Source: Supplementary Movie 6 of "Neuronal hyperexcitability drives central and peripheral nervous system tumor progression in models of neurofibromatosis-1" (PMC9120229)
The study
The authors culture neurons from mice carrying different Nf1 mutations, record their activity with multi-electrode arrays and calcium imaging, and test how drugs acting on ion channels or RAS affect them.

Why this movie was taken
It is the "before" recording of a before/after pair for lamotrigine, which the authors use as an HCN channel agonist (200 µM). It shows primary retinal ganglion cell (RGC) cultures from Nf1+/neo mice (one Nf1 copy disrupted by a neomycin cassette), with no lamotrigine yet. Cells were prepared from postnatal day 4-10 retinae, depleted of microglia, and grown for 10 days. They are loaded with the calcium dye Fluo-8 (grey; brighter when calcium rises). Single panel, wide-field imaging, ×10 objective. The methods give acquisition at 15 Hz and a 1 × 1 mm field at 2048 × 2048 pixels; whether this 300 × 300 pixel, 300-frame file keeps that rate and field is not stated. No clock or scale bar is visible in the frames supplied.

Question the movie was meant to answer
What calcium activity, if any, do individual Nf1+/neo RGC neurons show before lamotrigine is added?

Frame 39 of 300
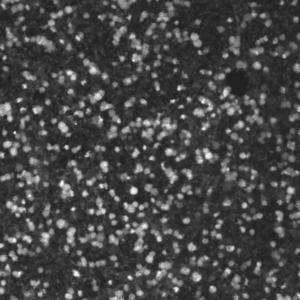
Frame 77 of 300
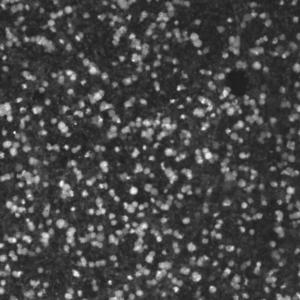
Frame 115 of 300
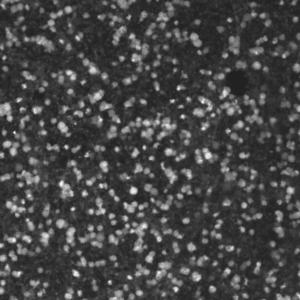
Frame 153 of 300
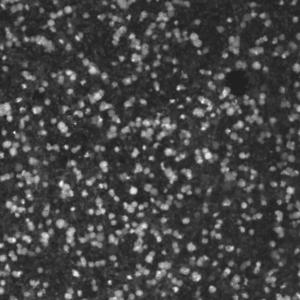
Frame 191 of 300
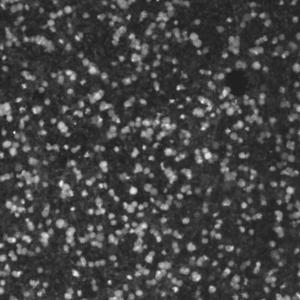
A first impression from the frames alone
Burst size grows with time since the last full burst, as if the network has a recovery time of about 27-29 frames. The burst times measured in my notes sort cleanly. After a full burst, events 23, 25 and 26 frames later (near 289, 203 and 65) are partial, while events 29, 32, 37 and 41 frames later (near 141, 112, 178 and 266) recruit almost everyone. Smaller local events fit the same order: a pair 9 frames after a full burst (150), a pair 20 frames after (100) and one cluster 20 frames after (245). Full bursts can follow a partial one quickly (15 frames at 65-80, 22 frames at 203-225), but then the cells that rested had been quiet since the earlier full burst. The order suggests that spread is gated by recovery in each cell or synapse, at roughly 1.8-1.9 s if the rate is 15 Hz. Candidates are transmitter depletion, slow afterhyperpolarization and sodium-channel recovery; HCN current could set how fast cells recover. The sorting is post hoc and rests on seven intervals (perfect separation by chance is about 1 in 35), so it is a hypothesis.

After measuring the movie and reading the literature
Nerve-cell bursts tend to spread further after rest
In one dish of mouse retinal cells, 18 linked cells flash together every 7-24 seconds or so, and flashes that follow soon after a full one tend to be dimmer and to recruit fewer cells, a familiar property of cultured nerve networks that shows no fixed recovery time here and did not clearly repeat in five other movies.

Limits first. This is one recording of 18 cells and about 11 events. Two strict nulls that respect the rhythm of the cells are not passed (p = 0.076; p = 0.11), and none of five other movies clearly repeats the rule. Cause is untested.

What is seen. Among hundreds of silent bright bodies, 18 dim cells flash in a loosely coordinated network, in local groups: bottom, right, centre, upper left and left edge. Some events recruit all groups, others one or two. Frames are unique, drift is under a pixel and bleaching is mild, so the flashes are real.

Does burst size grow with rest? As a tendency, yes. With one detector, 5 of 5 events 13-27 frames after a full burst recruited 28-56% of cells and 6 of 6 events 30-47 frames after recruited 83-100%, matching the first reader. The perfect split depends on how events are grouped: a second detector gave AUC 0.82-1.00 and p 0.003-0.18. Size against the single preceding interval is weak. Separately, transients are taller after longer rest in 17 of 18 cells, and in 15 of 18 with event size held constant; the left-edge pair does not follow.

A fixed recovery time of 27-29 frames does not hold. Upper-left cells fired at 165, 177, 186 and 194, the bottom group repeated at 20-23 frames and centre cells at 10-13; over a third of intervals are shorter than 27 frames. Groups rested under 12 frames joined 2 of 8 events, 12-18 frames 8 of 17, 24 or more 34 of 34. That looks graded, but local rhythms drifting in and out of phase could give much of it.

The time scale is also wrong. Fig 3E's vehicle trace matches cells of this movie at 12 of 12 peaks, giving about 0.61 s per frame. So 27-29 frames is about 16-18 s, roughly nine times the reader's value, which makes fast sodium-channel recovery an unlikely sole cause (inference).

Other movies. Regular networks in Movies 4 and 9 fire only full bursts at wide spacing, so the rule cannot be tested. Movie 8 is a counterexample for recruitment: 96% of a 27-cell network re-fired after 17 frames, at lower height. Pooled height trends are positive in Movie 8 and at chance in Movies 2, 4 and 9.

Prior work. The paper reports rates only. The same rule is established in cortical cultures, including with timed stimulation (PMC3240185). Only the setting would be new. Conclusion: a modest, plausible tendency of a known kind; the specific gate and its time are rejected.

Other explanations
1) Separate local rhythms with imperfect coupling: groups with slightly different periods coincide when in phase. For: distinct group trains, multi-front events (98-113, 163-177), shift-null AUC already 0.84, common-shift p = 0.076. Against: 34/34 recruitment after rest, height trend with event size held constant (15/18). About 0.3, and can coexist with the lead. 2) Chance or post hoc grouping of events. For: p from 0.003 to 0.18 by definition; clock reset only by full bursts lifts the AUC to 0.57. Against: the height trend does not use event definitions. About 0.15 as the whole story. 3) Dye or measurement artefact: residual calcium shrinks the next step. Against: the height measure is absolute, so residue would raise it; trend holds for intervals of 15 frames or more (17/18). Slow baseline correction after overlapping transients is not fully excluded. 4) Drift, bleaching, repeated frames: excluded (time held constant, 15/18).

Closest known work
Nearest: PMC3240185 (opened), rat cortical cultures on electrode arrays: the preceding interval best predicts network burst length, and evoked response length rises and saturates with prior inactivity, explained by depression and recovery. Same rule, tested by stimulation; differs in tissue and in measuring length, not fraction of cells. PMC4837393 (opened passages), cortex slice cultures: quiet time depends on preceding avalanche size and influences the next; cites exhaustion of releasable glutamate in CA3; shorter times. PMC4256014 (opened passages): retinal wave model, starburst-cell slow afterhyperpolarization limits wave size over tens of seconds; intact retina. PMC2098868 (opened passages): wave model with activity-dependent refractory periods. PMC3795681 (opened passages): nearly all-or-none bursts with fatigue. PMC1857824 (opened passages): burst-size distributions in hippocampal cultures, no interval rule in what I read. What is left as new: only the setting (dissociated Nf1+/neo retinal culture); nine searches found no such report, which is not exhaustive.

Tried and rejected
A first automatic onset detector on the other movies picked up noise on plateaus (median interval about 10 frames); its cross-movie numbers, including mostly negative height trends, are discarded for that reason. The second detector mixed unrelated cell groups and gave contradictory size-interval correlations (Movie 4 rho 0.76, Movie 2 0.55, Movie 8 -0.45, Movie 9 0.16), so cells were clustered first. Reader's 1.8-1.9 s: rejected through Fig 3E. Fixed 27-29 frame recovery: rejected by short repeats. Size against the single preceding interval: weak.

